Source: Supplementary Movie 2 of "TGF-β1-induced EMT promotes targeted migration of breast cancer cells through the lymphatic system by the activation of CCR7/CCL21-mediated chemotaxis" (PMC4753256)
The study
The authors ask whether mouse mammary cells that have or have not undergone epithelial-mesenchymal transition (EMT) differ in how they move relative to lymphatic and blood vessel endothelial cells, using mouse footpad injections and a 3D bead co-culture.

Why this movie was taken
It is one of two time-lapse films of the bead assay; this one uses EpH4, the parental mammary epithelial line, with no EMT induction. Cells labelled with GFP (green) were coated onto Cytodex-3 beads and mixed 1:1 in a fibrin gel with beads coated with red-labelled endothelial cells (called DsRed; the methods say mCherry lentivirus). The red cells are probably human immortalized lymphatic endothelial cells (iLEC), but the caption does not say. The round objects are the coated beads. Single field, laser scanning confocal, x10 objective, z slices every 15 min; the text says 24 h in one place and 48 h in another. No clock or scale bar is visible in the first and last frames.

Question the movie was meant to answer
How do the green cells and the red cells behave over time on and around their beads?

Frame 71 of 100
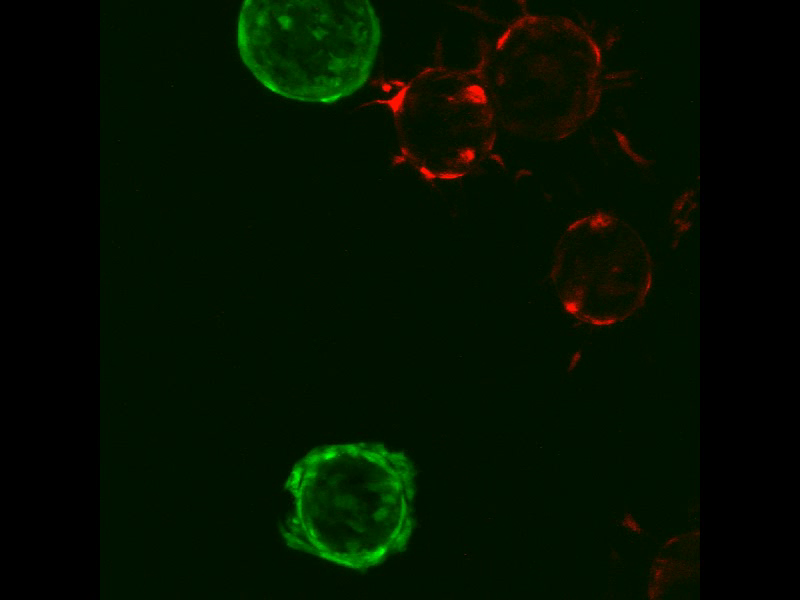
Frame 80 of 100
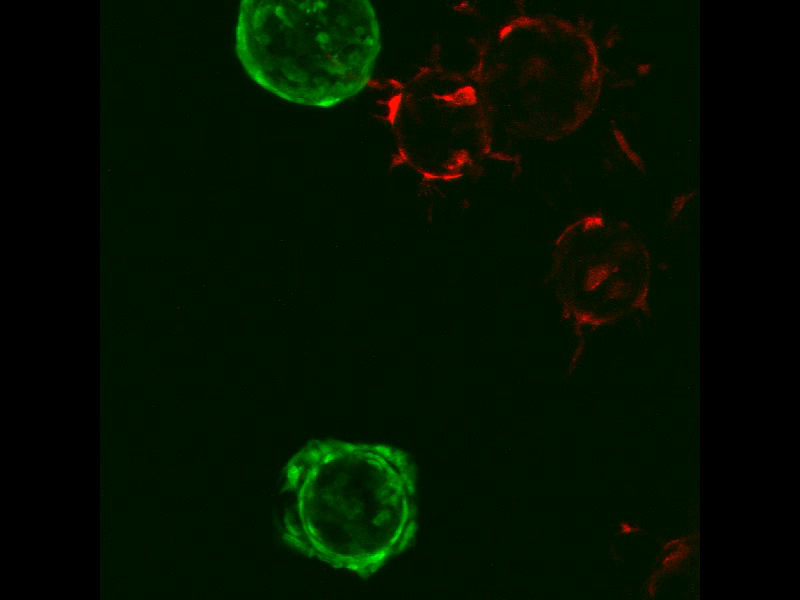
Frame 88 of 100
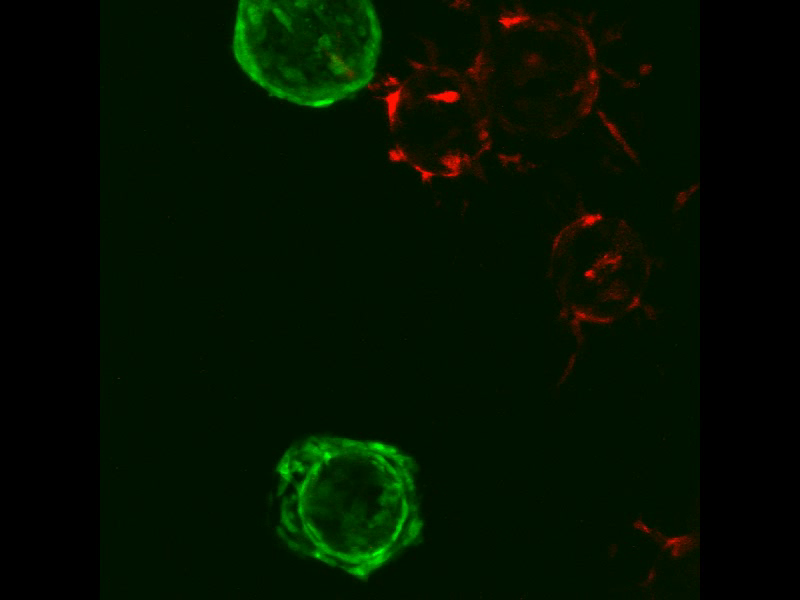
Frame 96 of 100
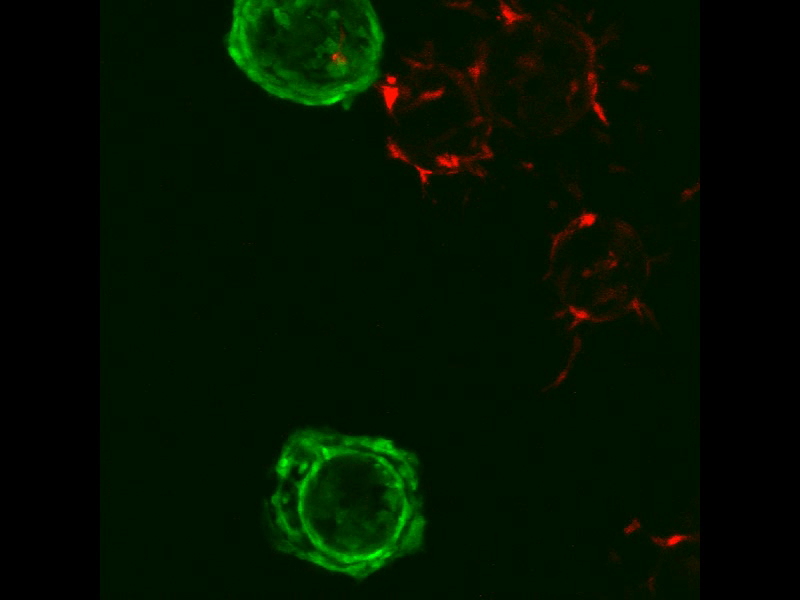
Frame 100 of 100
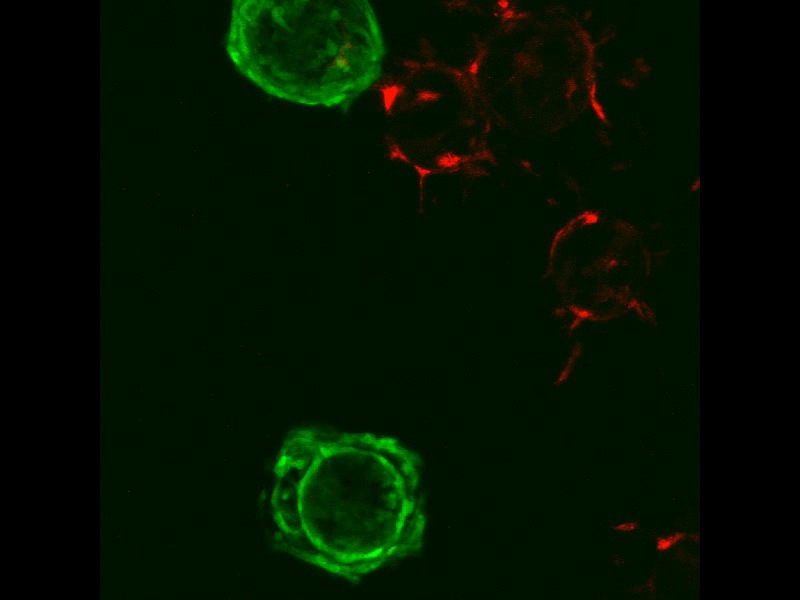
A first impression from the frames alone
A DsRed-positive knob separates from the capped cell before DsRed signal appears over the EpH4 coat and moves inward. Seen: around frames 66 to 71 a compact bright knob lies apart from, or is only thinly joined to, the capped cell on the side facing the EpH4 bead. From about frame 80 DsRed signal lies over the coat. It meets the rim around frames 83 to 85, then sits farther inside as a spot with short branches until the end, while the capped cell shrinks to a wedge. Inference: an endothelial cell or shed fragment may have transferred onto the epithelium and crawled on or under it, so the endothelial partner would be the invader, the reverse of what the assay was designed to detect. EpH4 uptake of endothelial material is another possibility. Depth overlap remains possible.

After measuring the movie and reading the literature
Endothelial cell body crosses over neighbouring epithelial bead
In one film, one red vessel-lining cell (or a cell-sized piece of one) sends a thin arm over a neighbouring bead coated with ordinary mammary epithelium, moves its body along that arm, lets go of its own bead and stops over the epithelium, but the film cannot show whether it touches the epithelium or passes above or below it.

First, what could not be tested: the movie carries no depth, no nuclear marker and no matched EpH4 repeat. Contact between the red cell and the epithelium is therefore unproved, and everything below rests on one event, on 1 of 2 EpH4 beads, in 1 of 2 movies.

The film was made to show that EpH4 epithelium, without EMT, stays on its bead. The red endothelial beads are far from quiet: cells sprout and come loose, as expected for endothelial cells on Cytodex beads in fibrin.

The red signal over the upper epithelial bead is real. The target area is dark through frame 60 (maximum 16.7) and reaches 181.8 later. The same detector never passes 25.7 on the upper-left of that coat or on the second EpH4 bead. Drift is under one pixel per six frames.

The reader's order of events needs correcting. A thin process with a bright tip lies well inside the bead outline at frames 75-76. A bright body then follows the same path from the capped cell, at about 3.56 px per frame from frame 76 to 92 (R2 0.97, with jumps in the tracked peak). It is joined to the capped cell at frames 82-83 and separate from frame 84. It stops near (338,56) around frame 93 and shows short branches. So red lies over the coat before the break, not after it. The knob of frames 66-71 may not be the moving body, and the capped cell's shrinkage mostly precedes the crossing.

This sequence is that of a migrating cell, and the inferred size fits a cell; a motile fragment remains possible. Uptake of debris explains a gap-spanning process poorly.

Against contact: brightness falls and recovers during the passage, which could mean movement in depth, and the green pattern is not displaced consistently. I put contact at about 0.5 and passage above or below at about 0.4. 'Invader' and attraction are untested.

The other movie shows no red body over a green coat in six frames measured. The source passages score only green cells reaching red beads; 'EpH4 cells did not migrate' is not contradicted. Figures 2f and 3e show loose endothelial cells, unremarked in the passages read. Endothelial movement toward tumour spheroids is published, as is LEC entry into LAM clusters. This is a modest single case of a known kind, testable in the original z-stack.

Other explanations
Rivals 1 and 2 concern different questions, so the numbers need not sum to one.
1. Same migrating cell, in the fibrin above or below the bead (depth overlap): ~0.4. For: no depth in the movie; red cells migrate freely in the gel; tip and body brightness fall and recover. Against: stops and branches over the coat for the last 8 frames. Not excluded.
2. Shed fragment, carried or crawling: ~0.10. For: no nuclear label; loose blobs near the wedge. Against: cell-like size (inferred), process-led movement, later branching.
3. EpH4 uptake of endothelial material: ~0.04. Against: a process spans the gap before the body moves; signal elongated and branched. No organelle marker, so not strictly excluded.
4. A different red cell arriving from out of plane: ~0.08. For: the tip is a separate spot at threshold 20 in frames 75-81. Against: the body track runs from the red bead.
5. Bleed-through, compression, drift: <0.01. Against: control areas never exceed 25.7.

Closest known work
Nearest opened: PMC4773852: HMEC-1 microvascular endothelial cells move directionally toward tumour spheroids within tumour-oriented collagen. Same: endothelial cells move toward another cell mass in a 3D gel. Differs: tumour lines, collagen, direction measured over many spheroids. What is left as new: one red cell passing over a non-EMT mammary bead coat, with contact unproved.
PMC11949067 (opened in passages): states that lymphatic endothelial cells invade LAM cell clusters; uses LEC-fibroblast spheroids. Differs: disease tissue, no bead crossing.
PMC10700205 (opened in passages): same theme, LEC-derived factors attracting breast cells; passages show only the tumour-to-LEC direction.
PMC7360583 (abstract only): Cytodex-3 fibrin bead assay, in which endothelial outgrowth is expected.
PMC4013117 (abstract only): single and collective endothelial migration in spheroid sprouting.

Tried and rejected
Bleed-through and compression: rejected by two control areas on green coats. Drift: rejected by image registration. Repeated frames: none. Green displacement or dimming under the red object, to place it in depth: no clear answer, does not support contact. Red over green coats in Movie 1: none in the six frames measured. Nearest-neighbour tracks of other red objects: 0.05-2.3 px/frame net for tracks of 10+ frames, against 2.88 for the piece of this track caught (frames 77-88); the tracking is crude, so no claim that it is unusually fast. My first mask of the green bead jumped in area between frames, so its depth values are not used. Capped-cell intensity as a mass balance: unusable because the core is saturated.

